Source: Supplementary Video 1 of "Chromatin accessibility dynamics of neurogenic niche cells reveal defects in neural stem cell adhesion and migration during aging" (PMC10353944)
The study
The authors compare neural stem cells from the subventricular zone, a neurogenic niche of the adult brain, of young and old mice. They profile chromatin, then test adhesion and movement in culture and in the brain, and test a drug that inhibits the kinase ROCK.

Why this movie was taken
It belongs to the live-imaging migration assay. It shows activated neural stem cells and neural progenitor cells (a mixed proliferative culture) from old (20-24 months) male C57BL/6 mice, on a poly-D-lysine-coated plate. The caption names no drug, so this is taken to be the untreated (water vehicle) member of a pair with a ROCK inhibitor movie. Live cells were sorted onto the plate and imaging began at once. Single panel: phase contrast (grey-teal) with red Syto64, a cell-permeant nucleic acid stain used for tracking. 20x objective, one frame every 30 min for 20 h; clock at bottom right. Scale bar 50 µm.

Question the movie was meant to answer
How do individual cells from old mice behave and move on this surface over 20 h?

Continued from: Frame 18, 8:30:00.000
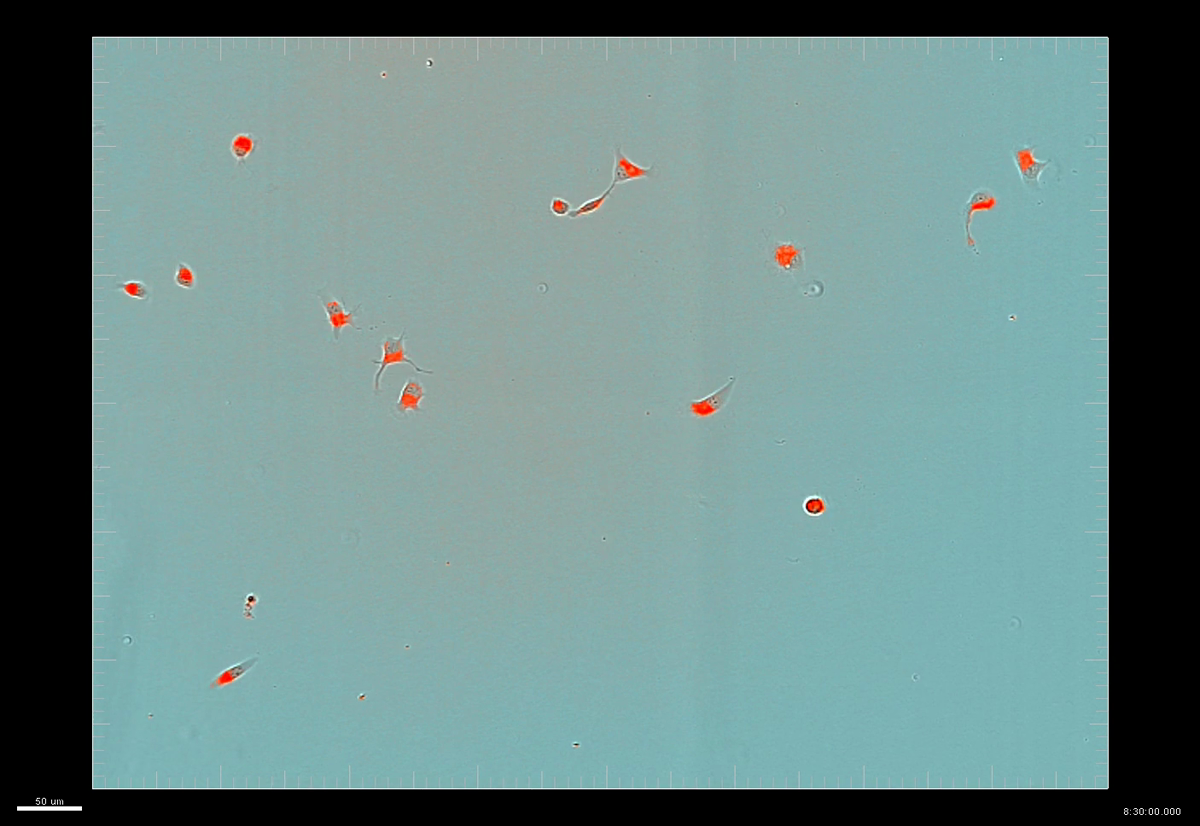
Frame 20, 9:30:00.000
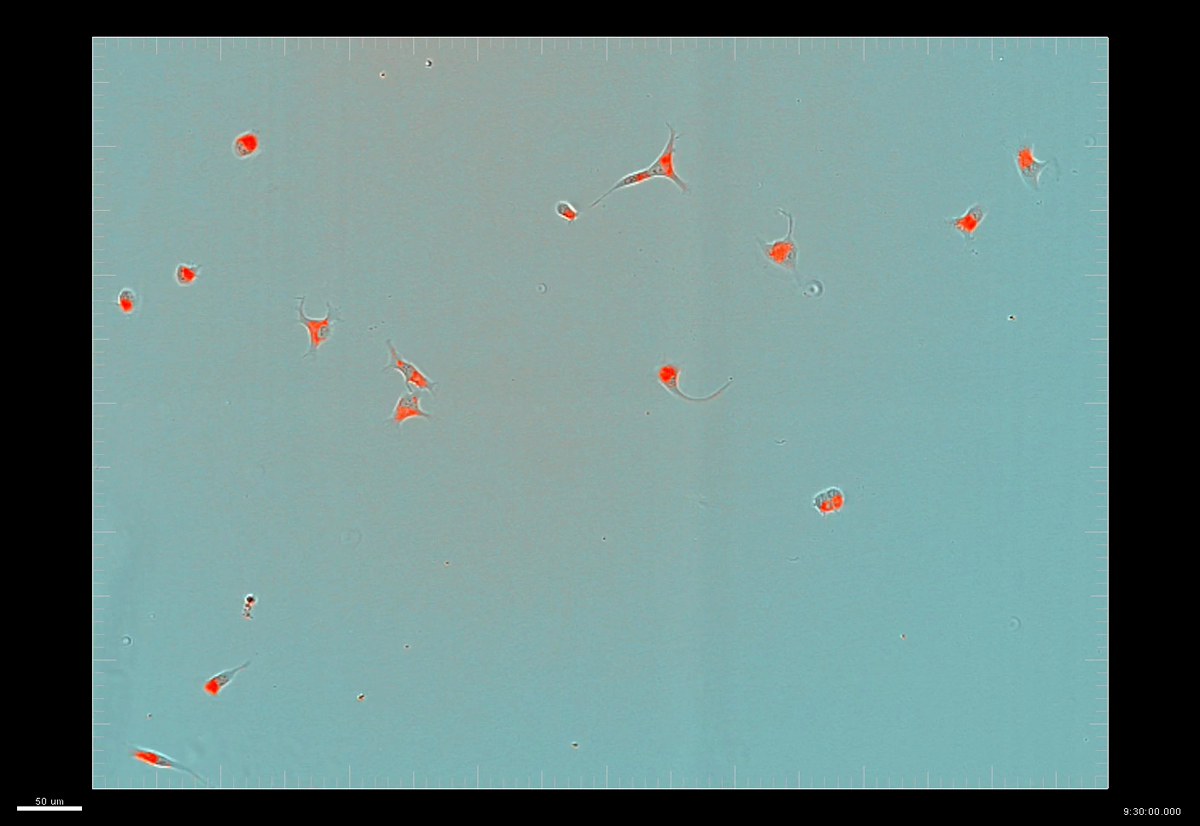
The sphere now divides, so its rounding was for mitosis. By 9:00 a cleft separates two lobes, each with its own Syto64 patch, and by 9:30 two adjoining daughters have begun to flatten, each with a paler nucleus beside its patch. Whether the last bridge between them is cut cannot be seen.

The linked cells stay together as they move. The leader advances about 25 µm by 9:00 and then nearly stops, yet the spindle behind it keeps going, covering over 40 µm in all and closing the gap until the two touch. That favours crawling along the neighbour over passive towing, although a shortening elastic link could do the same. Their round companion is left behind.

The teardrop-shaped cell shows persistent rear grip: its tail tip stays fixed while its body turns and travels nearly 40 µm, spinning out a long, curved tail that probably traces its path. Its Syto64-rich cytoplasm stays ahead of the nucleus, away from the tail. By contrast, a tailed cell near one edge shortens its tail and backs up about 15 µm. A newcomer crosses almost 40 µm in half an hour, so fast bursts remain possible in aged cells.

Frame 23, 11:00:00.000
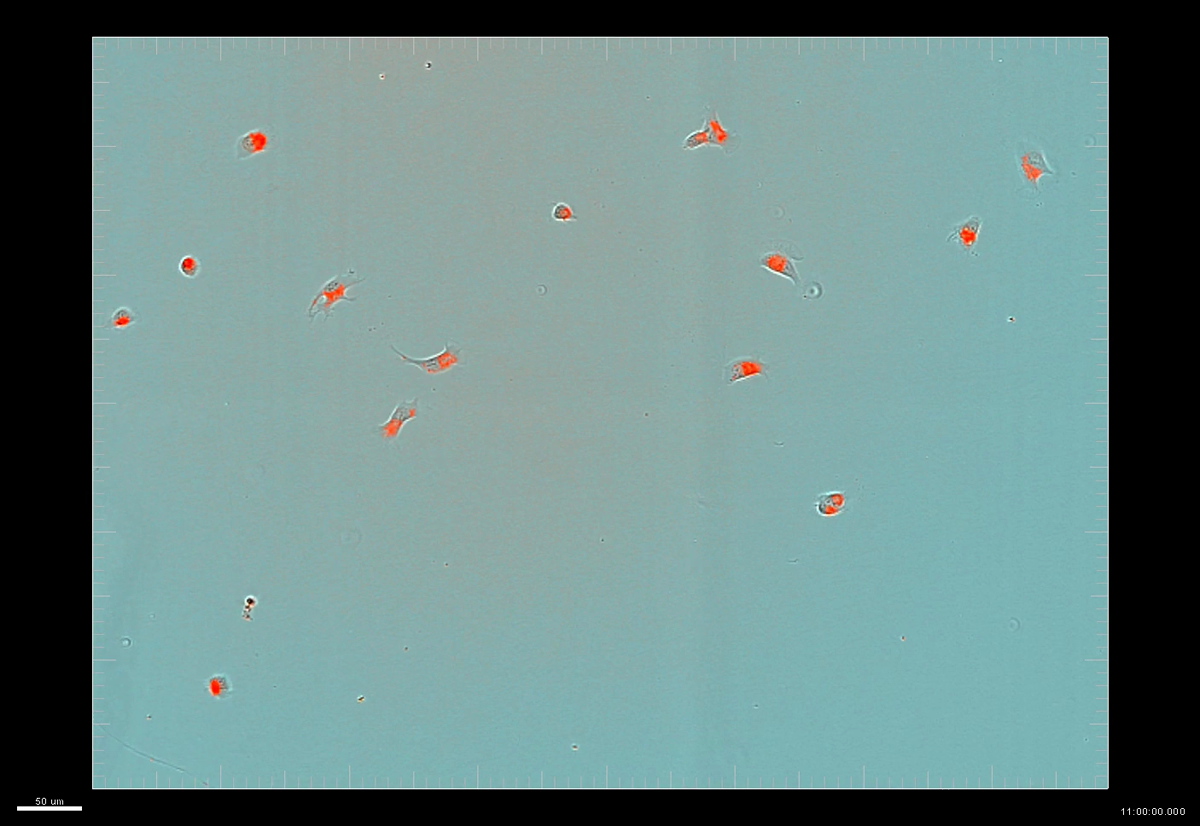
Several cells now settle the contest between rear grip and traction. The curved-tailed cell reverses: its tail tip holds until at least 10:30 while the body travels about 60 µm to the tip's site, mostly after 10:00. The body cuts across the arc, the tail still hooks at 10:30, and the Syto64-rich cytoplasm has swung round to lie ahead of the nucleus in the new direction. Active crawling after repolarisation, with the tail shortening alongside, therefore fits better than a taut tail reeling the cell in.

The linked pair keeps contact while moving roughly 50 µm. The follower absorbs its long rear process by 10:30, so release happens without breaking the partnership. By contrast, the two end-to-end daughters, touching at 9:30, part to about 60 µm, one trailing a tail; contact repulsion is possible. A cell near the edge migrates out of view, leaving a long, thin tail or retraction fibre, while another retracts its tail without travelling far.

The sphere's daughters stay pressed together in one compact outline, yet two nuclei lie side by side at 10:30 and two Syto64 patches are distinct at 11:00. Nuclear division is therefore complete, whereas the end of cytokinesis cannot be read while the cells overlap.

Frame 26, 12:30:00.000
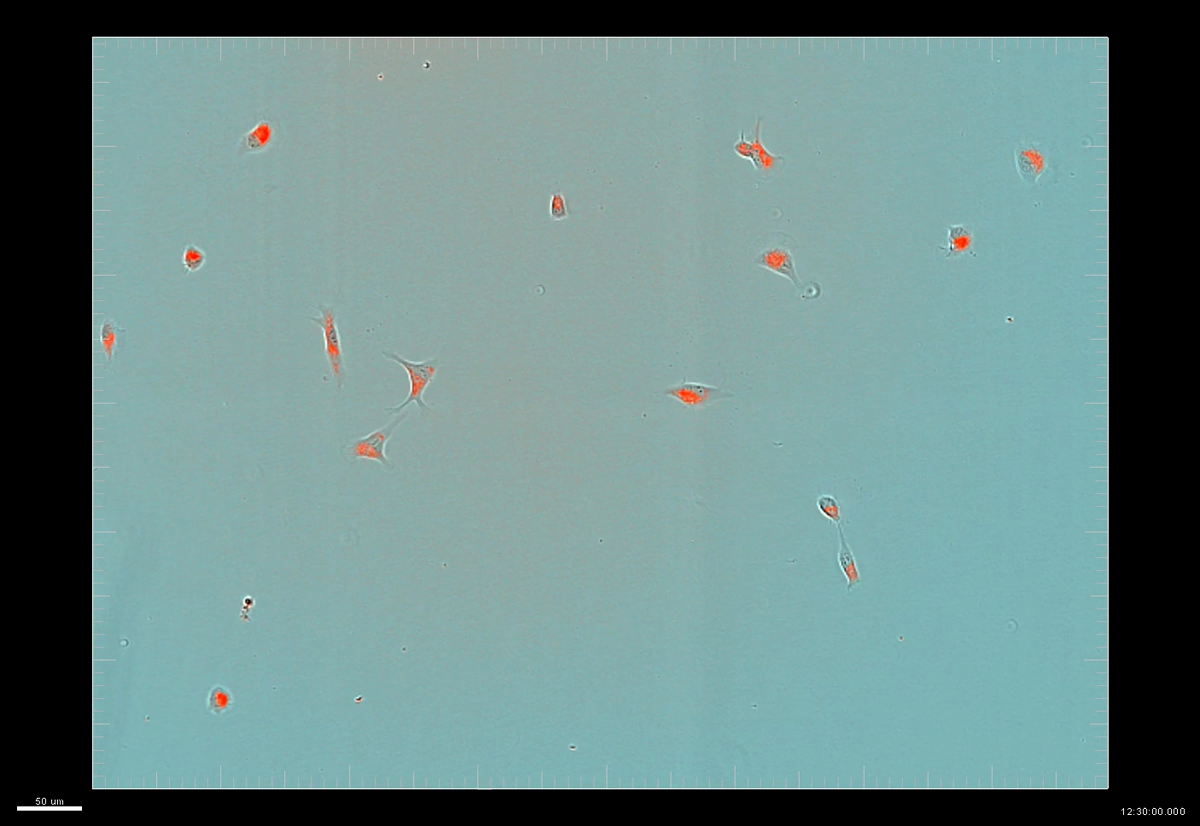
The sphere's daughters finally part: by 11:30 they taper into two distinct cells, by 12:00 they stand about 40 µm apart, and by 12:30 about 50 µm. One stays compact at the division site while its sister tapers and crawls away, its Syto64-rich cytoplasm leading its nucleus, still joined to it by a thin strand. This could be a trailing process or a persistent intercellular bridge; Syto64 cannot distinguish them.

The end-to-end daughters that parted earlier connect again. The one that trailed a tail absorbs it and swings toward its sister, which sends or trails a thin process to it; by 12:30 both are multipolar and link, or nearly link, across roughly 60 µm. Simple contact repulsion therefore explains their behaviour poorly.

The touching pair travels another 35 µm or so together. An isolated cell turns and covers nearly 50 µm, ending bipolar. Another advances a similar distance by 12:00, then partly retreats as it stretches along its tail, showing again that rear grip can cost ground. Several others barely leave their sites.

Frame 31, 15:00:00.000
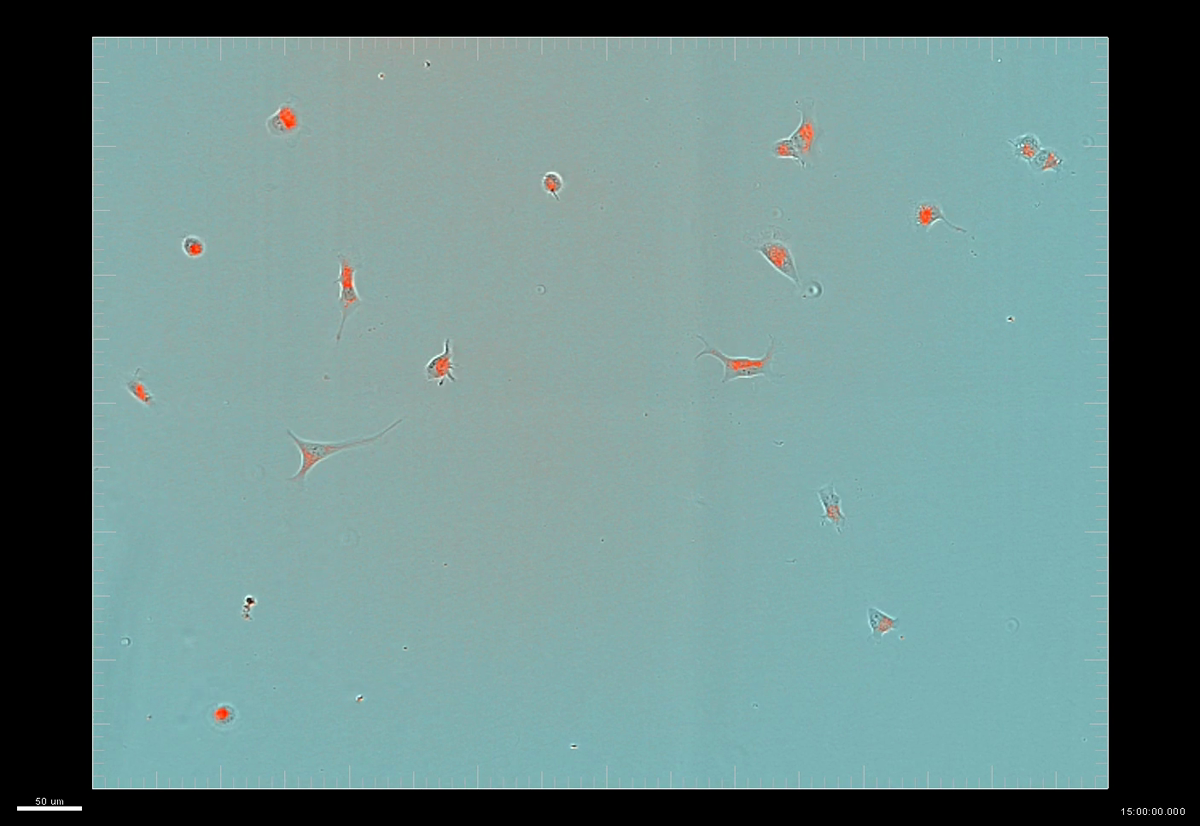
The linked sister cells part by 13:00, showing how reversible these contacts are, and then handle rear grip differently. One moves about 45 µm while its tail tip stays fixed, stretching the tail to roughly 60 µm as its front broadens into two prongs. Its former partner travels about 40 µm away from an anchored tail, then from 14:00 turns back along it and ends contracted and spiky near the tail's former tip. Nearby, a spindle advances, backs up and advances again, spending much of its path on reversals.

The old cells are still dividing: one rounds by 13:00, has two Syto64-positive lobes at 13:30, and gives separate daughters that extend fine protrusions by 15:00.

The strand between the earlier daughters is gone by 13:00. A trailing process or late abscission would both fit; one stays near the division site while its sister migrates nearly 50 µm. The touching pair still travels together, so contact persistence varies among cells.

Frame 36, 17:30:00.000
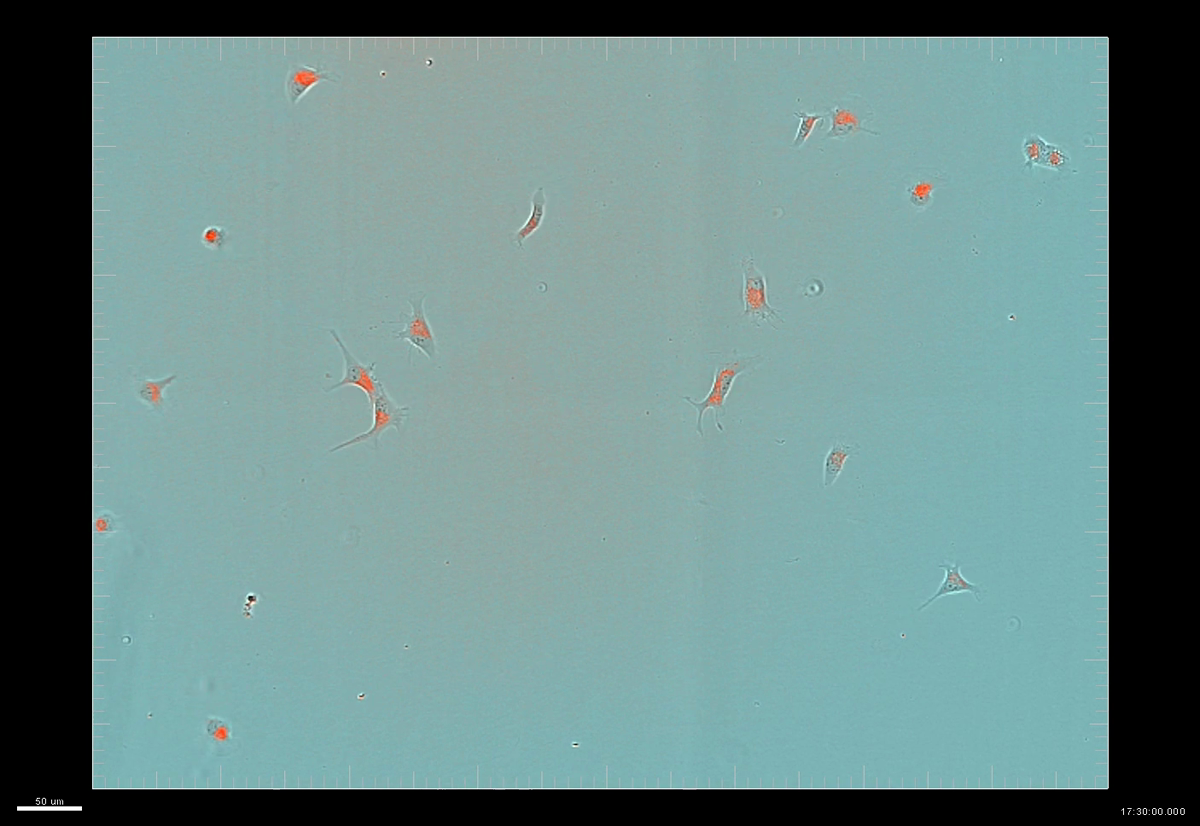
Rear grip again sends a cell back along its own path, this time with a neighbour in its way. The two-pronged cell abandons its advance and runs along its old tail toward the spiky cell, reaching it by 16:30 and stretching a new tail to roughly 100 µm. It bends around at the contact, then by 17:30 returns about 50 µm while its tail tip barely shifts. Contact may have triggered this turn, but tension in the anchored tail could also explain it. The returning cell meets a spindle cell that has moved in, while the spiky cell flattens and tapers.

Elsewhere, a rounded cell re-spreads into a spindle and moves about 30 µm without dividing, so rounding alone did not mean mitosis. Two touching cells separate, showing again that contact is reversible. One cell covers about 60 µm net, whereas another absorbs its tail for under 20 µm of travel, and two compact cells hardly move. Motility in this old population therefore remains uneven, and no new division is evident.

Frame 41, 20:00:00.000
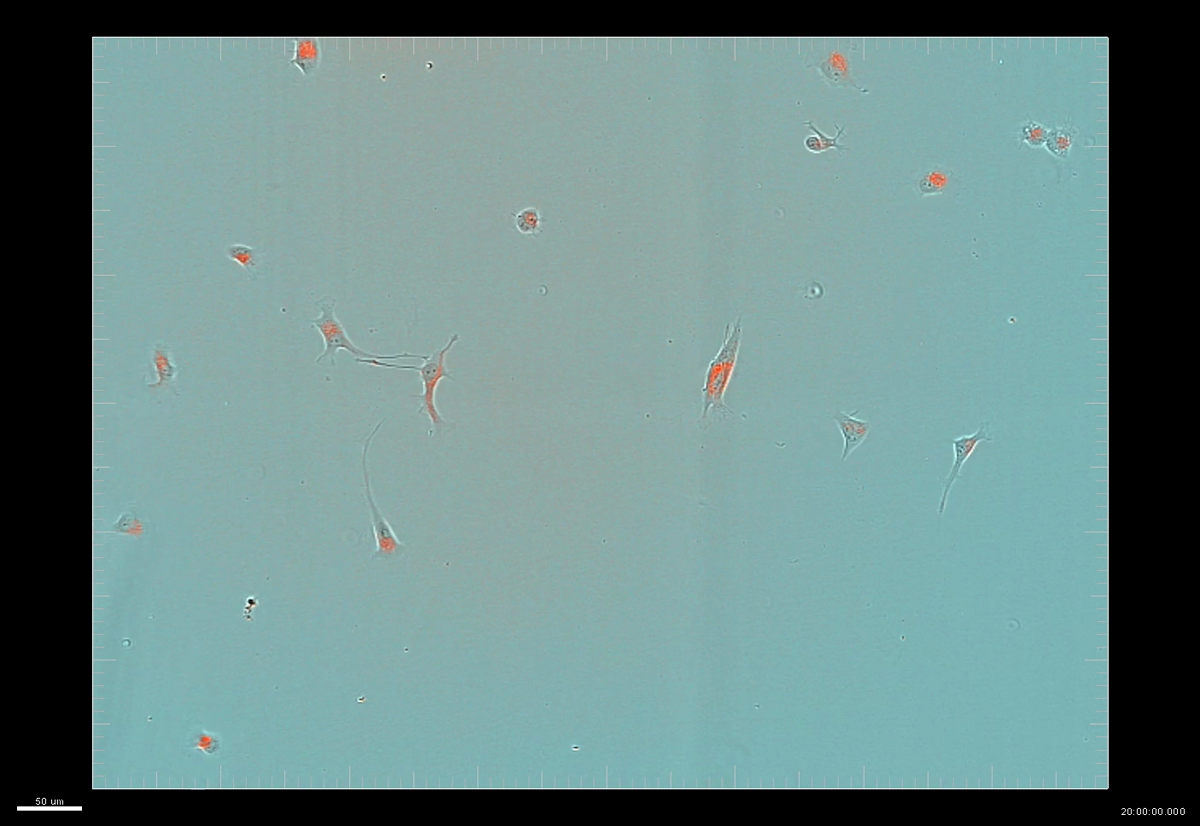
Contacts among these old cells remake themselves as migration continues. Two cells bridge about 65 µm with a process by 18:00, meet by 18:30, then align tightly side by side, so contact can draw cells together, perhaps through adhesion or crawling along a shared process. In the three-cell cluster, one breaks away and travels nearly 100 µm, its tail tip yielding only slightly, so the tail stretches almost as far. The other two spread to about 90 µm apart but remain joined by long, overlapping processes, which may carry tension.

An isolated cell covers roughly 105 µm, including over 40 µm in the last half hour, so rear grip does not prevent bursts. One spindle rounds by 19:00 and stays round; mitosis or detachment is unresolved. Another rounds, then regrows a branched process with no clear division.

Over 20 h, aged cells crawl in stops and reversals, often with slow rear release. Without young or ROCK-inhibited cells here, age and ROCK cannot be assigned as causes.

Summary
Freshly plated neural stem and progenitor cells from old mice crawl by extending processes, gripping the substrate and pulling their bodies along. Actomyosin probably supplies the traction, but no frame shows it. From 0 to 2 h, the cells mostly explore with protrusions. By 4 h, one follows an extended leading process with a rapid body jump. From 5:30 onward, held tails often accompany limited travel: some release, others stretch, and several cells run back toward them.

Proliferation accompanies migration. One cell divides around 2:30-3:00, and an end-to-end pair and the dark-capped cell's pair appear by 7:30. The latter is a probable division, supported because its round partner later spreads and migrates. A sphere divides by 9:00, though its daughters stay pressed together until about 11:30, and a fifth cell divides at 13:00-13:30. With one lasting arrival from outside the field, 12 cells become 18.

Contacts also matter: one pair is linked from about 8:00, touches from 9:30 and keeps company until about 17:00, while others link, part and reconnect. By 20 h, two cells lie tightly aligned and another trails a tail of nearly 100 µm.

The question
The movie answers clearly how these individual old cells behave, but only partly how fast or far the population moves. They move intermittently and unevenly: bursts reach about 65 µm in half an hour (3:30-4:00) and more than 40 µm elsewhere (14:00-14:30, 19:30-20:00), while pauses and reversals reduce net progress (4:00-5:30, 9:30-11:00, 15:00-17:30). Slow tail release often accompanies travel (8:30, 20:00), and some cells stay near one site for hours (0-5:30). Divisions and contacts interrupt or redirect crawling (7:30, 8:30, 12:30). One field, half-hour sampling and few cells limit estimates of speed. Without young or ROCK-inhibited cells, the movie cannot attribute this behaviour to age or ROCK.

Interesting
Sister cells can diverge in motility: after the sphere divides, one daughter stays near the site while the other migrates (12:00-15:00). This could mean unequal fate or adhesion, or chance. The event is clear, but its meaning is uncertain. Tracking many sister pairs, then staining them for stem-cell and neuroblast markers, would test it.

Cells often return along their own tails (9:30-11:00, 15:00-17:30). The tail could act as an elastic anchor, or its adhesions could mark a path. In the first case the cell cuts across its curved tail with its Syto64-rich cytoplasm turned toward travel, which favours active repolarisation. I am confident of the returns, but not of the mechanism. Laser-cutting tails and imaging paxillin and myosin would separate these ideas.

Syto64 fills many cell bodies at 0 h but soon shrinks to a patch beside a nucleus that looks poorly stained. In the large anchored cell, which never divides, the displayed signal falls by about half by 6:30, so dilution by division cannot explain it; efflux, redistribution or bleaching could. From about 6 to 12:30 the patch tends to lie on the side toward which a cell next moves (about 70% of the larger steps); the bias is not clear later. It may mark organelle- or RNA-rich cytoplasm ahead of the nucleus. The dimming is clear, but its cause and the patch's identity are unknown. Comparing illuminated with dark controls, and imaging Golgi, mitochondrial and genetic nuclear markers, would help, and would also check whether the dye alters motility.

